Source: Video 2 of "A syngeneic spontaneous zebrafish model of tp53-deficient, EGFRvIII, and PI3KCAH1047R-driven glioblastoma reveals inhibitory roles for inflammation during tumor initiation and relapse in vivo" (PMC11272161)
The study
The authors make a glioblastoma-like model by injecting one-cell tp53-mutant zebrafish embryos with DNA in which the her4.1 promoter (neural progenitors and radial glia) drives human EGFRvIII, human PI3KCA H1047R and the red fluorescent protein mScarlet (together called p53EPS). Expression is mosaic. They use live imaging, gene expression analysis and gene targeting to study immune cells in the tumour surroundings.

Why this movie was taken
It is part of the live confocal imaging of early lesions and follows individual cells in the brain at 12 days post fertilization. The fish also carry Tg(mpeg1.1:EGFP), which labels microglia/macrophages. mScarlet marks p53EPS cells. The display colours are not stated; they appear to be magenta for mScarlet and green for EGFP. Single panel, no printed clock or scale bar; frame interval, total duration and scale are not given.

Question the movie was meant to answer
How do individual microglia/macrophages and p53EPS cells behave over time, in shape, position and relation to each other?

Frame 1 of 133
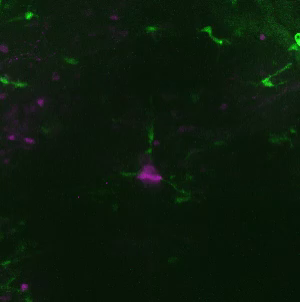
This is the living brain of a 12-day-old zebrafish in which a few her4.1-lineage progenitors or radial glia carry oncogenes. EGFRvIII signals without ligand and PI3KCA H1047R keeps the PI3K–AKT pathway active, while the tp53-mutant background weakens the usual arrest or death response. Around these mScarlet-marked p53EPS cells are mpeg1.1:EGFP microglia/macrophages. In healthy brain, microglia hold spaced territories, sweep fine processes through the tissue, and converge on damaged or dying cells to engulf them. The movie asks what they do at an early lesion: ignore, contact, eat or perhaps support the transformed cells.

At the start, the p53EPS population is mosaic and sparse. One bright mScarlet-positive mass, probably a single large cell or a tight cluster, sits alone in the middle, and smaller, dimmer positive bodies gather in a looser group to one side. Microglia are mostly scattered and thin, with elongated bodies and branches, as expected of surveying cells. Three EGFP-positive elements already point toward the central mass from different sides, and one slender process reaches its corner. That suggests contact, but overlap in depth could mimic it. EGFP is not evident within the mass, so nothing yet shows engulfment; whether these cells are being recruited needs later frames.

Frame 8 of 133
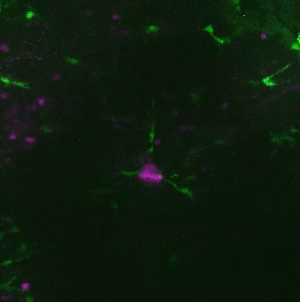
The microglial cell beside the central p53EPS mass is straightening along the arm that already touches it. The part that folded back beneath it is gone and the EGFP now lies in line with the arm, which looks thicker and more continuous up to the mass's corner. The folded part was as bright as the rest, so it may have been a side branch withdrawn or the cell body itself swinging in; either way the cell's bulk has come slightly nearer the mass. Keeping one arm while withdrawing or realigning the rest suggests a process stabilised at the target, probably through local actin assembly and adhesion, although a shift in depth could also hide a branch.

A microglial cell far from the mass remodels while its body stays put: the short branch on one side fades and the opposite one becomes slightly clearer, while its long process holds. Branch turnover is therefore not specific to the lesion.

The other two EGFP-positive elements still point at the mass without clearly advancing. The mass keeps its shape and mScarlet signal, with no EGFP cup around it, so lasting proximity is supported but engulfment is not, and recruitment is only hinted at.

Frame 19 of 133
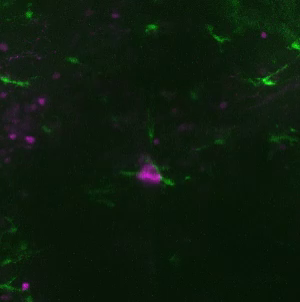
The microglial cell beside the central p53EPS mass has moved from touching it to moving onto it. Its tip stays at the mass's corner while the arm thickens and the trailing body is drawn in over two successive images, until a short, stout cell abuts the mass; its centre goes from about one mass-width away from the corner to about a quarter of that. This looks like movement along an anchored leading process, probably with adhesion at the front and actomyosin contraction pulling up the rear. Recruitment of at least one microglial cell is now supported.

As the body closes in, EGFP also appears along the mass's adjacent flank, suggesting that the cell is spreading over its surface. This could begin a phagocytic cup or be simple contact, and overlap in depth remains possible. The mass keeps its mScarlet signal and general shape, so engulfment is not shown.

Recruitment is not uniform: the microglial element above loses its tip nearest the mass, by retraction or by leaving the focal plane, while the one on the opposite flank holds its position.

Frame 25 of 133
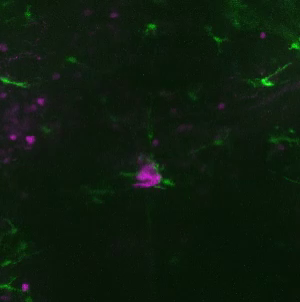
The microglia are holding contact with the central p53EPS mass rather than visibly engulfing it. The stout recruited cell stays beside its corner without advancing further, and the microglial element on the opposite flank also persists. Along the upper flank, the smooth EGFP edge becomes patchy and branched, probably because actin-driven processes are probing and reshaping over the surface. The recruited cell's bridge to the mass now looks less continuous, so the pulling-in proposed earlier has stalled or its contact is being rearranged.

The mass itself appears to extend a flat mScarlet-positive lip from its lower side. This could be a protrusion, but a thin EGFP streak lies at the same level and faint cells elsewhere change together, so a tissue shift between or during scans may explain it, along with the loss of the small EGFP fragment nearby. The mass stays bright, without a closed EGFP cup or visible mScarlet transfer into microglia, so killing and uptake remain unsupported.

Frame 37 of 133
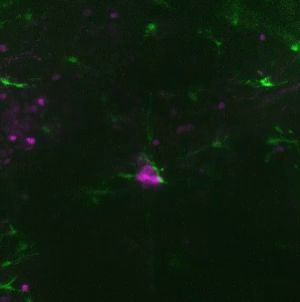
The recruited microglial cell has resumed its advance and now presses onto the central p53EPS mass. Its body, which lay beside the corner, has shortened to a small tail outside it, and EGFP overlaps mScarlet where they meet. The overlap appears partway through the interval and then persists, so the stall noted earlier was temporary. EGFP along the upper flank also becomes a more continuous edge running to this corner, probably membrane spreading by actin assembly. This fits tight contact or an early phagocytic cup, but a cell lying above or below the mass would look the same. The mass stays bright and its far side uncovered, so uptake is not shown. Its flat lower lip is gone, favouring a tissue or scan shift over a true protrusion.

A nearby microglial cell's thin process reaches slightly further toward the mass. A distant one progressively withdraws its long process while a shorter arm becomes clear in another direction, so ordinary surveillance continues away from the lesion.

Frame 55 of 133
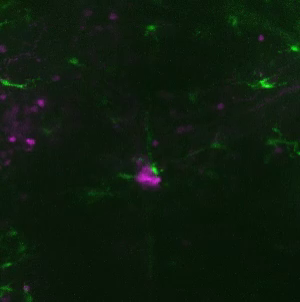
Microglia now touch p53EPS cells at two places, in different ways. At the central mass, the recruited cell changes its grip: EGFP leaves the corner and gathers into one compact, bright body against the upper flank. It does so between two successive images, so the path is not recorded, and then holds. The cell probably released its adhesions at the corner and contracted along membrane already spread on the flank, although a focal shift could contribute. The uncovered corner has no obvious bite missing, so the earlier overlap was more likely reversible contact than a phagocytic cup.

Away from the mass, an isolated round p53EPS cell among branched microglia loses about half its mScarlet, while the main mass and the looser group keep theirs. At the end, the microglial cell beside it extends EGFP onto it, and the two signals overlap. This could be a microglial cell reaching a p53EPS cell already dying or losing its contents, and perhaps starting to engulf it. The dimming begins before the overlap, so the contact did not visibly start it, and a local change in depth could dim it too.

The element on the opposite flank keeps its place, and the neighbour's thin process points at the mass without reaching it.

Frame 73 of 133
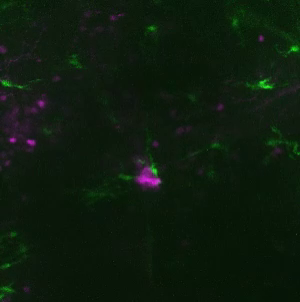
The recruited microglial cell keeps its hold on the central p53EPS mass and re-spreads along it. Early in the interval its compact body stretches into a wedge along the upper flank, joins the thin EGFP strand above and loses the small fragment beside it. A trace of EGFP returns at the corner it had vacated. Actin-driven extension over a surface it already adheres to would explain this. EGFP also lies on the dim mScarlet-positive bodies above the mass and narrows there to a small streak, which could be a process tip or an ingested fragment. The mass stays bright and unenclosed.

The isolated p53EPS cell touched by a microglial cell keeps fading, to about a quarter of its early mScarlet. The microglial cell first spreads directly beside it, then is no longer seen there, and another points an arm at it before shortening. The faded cell stays round and in place, with no mScarlet carried off, so clearance is possible but uptake is not shown. A dimmer p53EPS cell nearby fades too, which makes a local depth change a serious alternative.

The neighbour's thin process lengthens until its faint tip comes close to the mass, then shortens or dims while its body stays put, which looks like probing. Distant microglia show new branches, consistent with surveillance or a small focal shift.

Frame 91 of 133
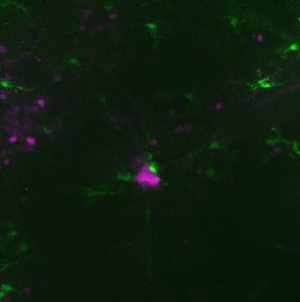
The recruited microglial cell stays attached to the central p53EPS mass while its extensions keep changing, so this is sustained, dynamic contact without visible uptake. Its bright body holds the upper flank, and the strand above becomes thicker and beaded before looking broken near the body at the end. That could be membrane flowing along an extension and then partly withdrawing.

The small EGFP streak over the dim mScarlet-positive bodies above the mass brightens through most of the interval, then vanishes in the last image. The element on the opposite flank alternates between slender and broad but never leaves, suggesting ruffling at a stable contact or small focal changes. A focal shift is likely at the end: the mass looks more uniform, the streak goes and the neighbour's thin process fades together. I would therefore not read these as remodelling or clearance. The mass stays bright and unenclosed.

The isolated p53EPS cell that faded remains a weak, round mScarlet body at about a quarter of its early signal or less, with no EGFP on it, so its loss has slowed rather than ended in visible uptake. Another microglial cell returns from a briefly branched form to the compact body it had before, consistent with ordinary surveillance.

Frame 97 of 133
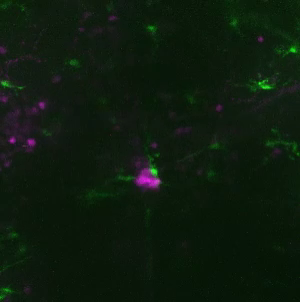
The recruited microglial cell remains attached to the upper flank of the p53EPS mass while reshaping the part outside the contact. Its body changes from a wedge to a rounder, compact form, and the broken strand above is now a forked extension reaching the body again. EGFP also runs from the body down to the corner the cell first touched and slightly beyond it as a thin strand, so the cell probably holds the whole flank. This is probably another cycle of actin-driven branching and retraction around a stable adhesion. The element on the opposite flank narrows to a slender process but still touches the mass.

These changes appear together between two successive images, while the whole field shifts slightly, so a change in focal plane probably contributes. The neighbour's thin process reappears pointing at the mass, supporting the view that it had left focus rather than retracted. The dim mScarlet region above the mass now resolves into rounded bodies, favouring a cluster over a single large cell; these could be fragments, but no EGFP surrounds them. The mass stays bright and unenclosed, so contact persists without evidence of uptake.

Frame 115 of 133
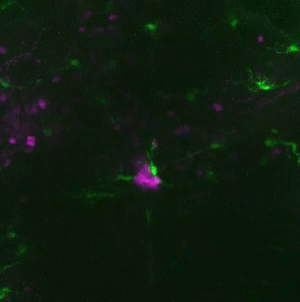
The recruited microglial cell now extends its contact from the central p53EPS mass to a small mScarlet-positive body just above it. Its forked extension becomes a straighter, more continuous process ending at this body, probably through actin-driven extension, while the cell body stays on the upper flank and lengthens. As the process arrives, EGFP increasingly overlaps the small body, and the overlap persists. This is the clearest candidate so far at the central lesion for uptake of a small p53EPS cell or fragment, but wrapping or overlap in depth would look alike, and the body has not moved toward the microglial cell. The main mass remains bright and unenclosed.

The mass's flat lower lip returns briefly, along with a similar smear on a distant p53EPS cell, and both vanish; this supports tissue or scan motion over protrusion.

Away from the lesion, a branched microglial cell ends with a fuller fan of fine processes, consistent with continued surveillance, although a focal change may contribute.

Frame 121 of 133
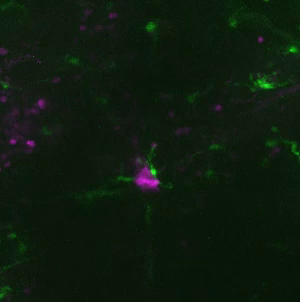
The recruited microglial cell is still probing the small mScarlet-positive body above the p53EPS mass, but it has not visibly taken it up. The thin process still reaches that body. The EGFP overlap there drops by about half without disappearing, and the body keeps its mScarlet and its place. This weakens the uptake candidate and fits reversible touching or partial wrapping, although a change in depth could also reduce the overlap.

The microglial cell body on the upper flank becomes smaller, while the thin strand beyond the corner it first contacted brightens into a short hook. EGFP can be followed from the body down the flank into this hook, so membrane may be moving from the body into an extension of the same cell through actin assembly. EGFP also overlaps part of the dim cluster above, though whether that belongs to the same cell is unclear. The changes appear together across the field between two successive images, so a focal shift probably contributes. The main mass remains bright and unenclosed, and the opposite flank's contact persists.

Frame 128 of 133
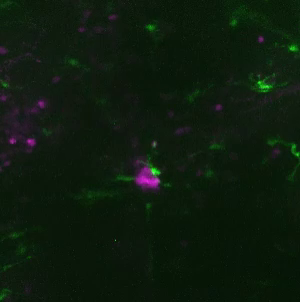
The recruited microglial cell is drawing membrane back to the p53EPS mass while EGFP gathers on the small mScarlet-positive body above. The process that reached this body is now short and broken, while the cell body on the upper flank has become broader, probably because actomyosin contraction is pulling membrane into it. The hook beyond the corner that the cell first contacted also shrinks to a small fragment.

EGFP overlaps the small body more strongly than at any earlier time, although the visible bridge to it is almost gone. A wrapped tip joined by a very thin neck, or one out of focus, would fit, as would a detached piece of microglial membrane or a small p53EPS fragment held by a microglial process. Because the body keeps its mScarlet and its place, pulling-in or digestion is not shown. The main mass stays bright and unenclosed, with the opposite contact intact.

Away from the lesion, a microglial cell near the tissue edge shows more continuous branches, consistent with surveillance or a focal change.

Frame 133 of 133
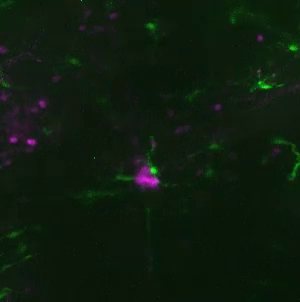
The recruited microglial cell has sent its process out again from the p53EPS mass, alongside the small mScarlet-positive body and slightly past it. Its body on the upper flank shrinks to a compact, round form as this process becomes nearly continuous, consistent with membrane moving into an actin-driven extension, although a focal shift may contribute. The restored bridge makes the detached-membrane idea in the previous note less likely. EGFP now lies mostly beside the small body, which keeps its mScarlet and place but looks more elongated, favouring repeated touching or partial wrapping over completed uptake.

The opposite flank's contact persists, while the microglial element below loses its bright tip. Away from the lesion, one branched cell loses part of its fan and another's lower arm thickens, so remodelling is not confined to the tumour cells, although this last image is softer than the others.

The movie ends with the main mass bright and unenclosed. It supports recruitment and prolonged, changing contact there. The isolated p53EPS cell that a microglial cell touched is now barely visible, at about a sixth of its peak mScarlet; that could be clearance, death or loss of focus. No engulfment is clear, and the movie does not show whether contact helps or harms p53EPS cells.

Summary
The p53EPS cells are her4.1-lineage cells carrying growth-driving oncogenes in a tp53-mutant brain, and mpeg1.1:EGFP microglia/macrophages survey the tissue around them. In frame 1 one microglial cell already reached the corner of the central p53EPS mass with a thin process. By frame 19 it had drawn its body up to the mass, probably by adhesion at the front and actomyosin contraction behind. Its advance paused around frame 25, and by frame 37 it pressed onto the corner. From frame 43 EGFP lay mainly on the upper flank, where it stayed while changing shape. From frames 103–133 an extension repeatedly met a small p53EPS body nearby, with EGFP overlap strongest at frames 127–132. Elsewhere, an isolated p53EPS cell lost about half its mScarlet between frames 37 and 55, was overlapped by microglial EGFP at frame 55, and faded to about a sixth of its peak by the end. A second microglial element held the opposite flank throughout, while distant cells kept remodelling. The main mass stayed bright and unenclosed. The movie holds 23 distinct images, each repeated for six frames, at an unknown interval, so abrupt steps and pauses between them carry no speed.

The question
The movie answers this partly. It shows well that microglia/macrophages change shape continually, that at least one moves to the p53EPS mass (frames 1–37), and that contact then lasts while its form and position change (frames 43–133). Most p53EPS cells hold their shape and place; one fades. The brief flat lip was probably tissue or scan motion. Long, changing contacts without engulfment are also known from AKT1-expressing cells in larval zebrafish brain [PMC5821457].

Engulfment is unresolved. The overlaps at the small body and the isolated cell could be uptake, wrapping or depth. Cell identity is also uncertain: an EGFP strand already lay above the mass in frame 1, so the later flank body and extension may include a second cell. The movie cannot say whether contact helps or harms p53EPS cells.

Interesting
1. The isolated p53EPS cell fades around the time a microglial cell reaches it, while other bright p53EPS cells keep their signal. It may be dying and then cleared. Confidence is low to moderate: dimming starts before contact, no mScarlet is carried off, and a dimmer neighbour also fades, so local depth drift could contribute. Test with full volumes, a death reporter and a label for phagosomes.

2. Pale EGFP–mScarlet overlap recurs at the mass's corner (from frame 61), on the dim bodies above the mass (frames 19–90 and again late) and at the small body (frames 103–133). This could be nibbling (trogocytosis) without whole-cell uptake. Confidence is low, because depth overlap looks identical. Test with fast high-resolution volumes and a pH-sensitive reporter in p53EPS cells.

3. Microglia converge on the central mass, while few visibly contact the looser p53EPS group. The mass may release ATP, which draws microglia to AKT1-expressing cells through P2ry12 [PMC6685703], or EGFP strands lying in line above and below it may mark a midline or vascular track that makes it easy to reach. Confidence is low, with one mass and one field. Test by counting contacts per p53EPS cell in volumes, blocking P2ry12, and labelling vessels and ventricles.

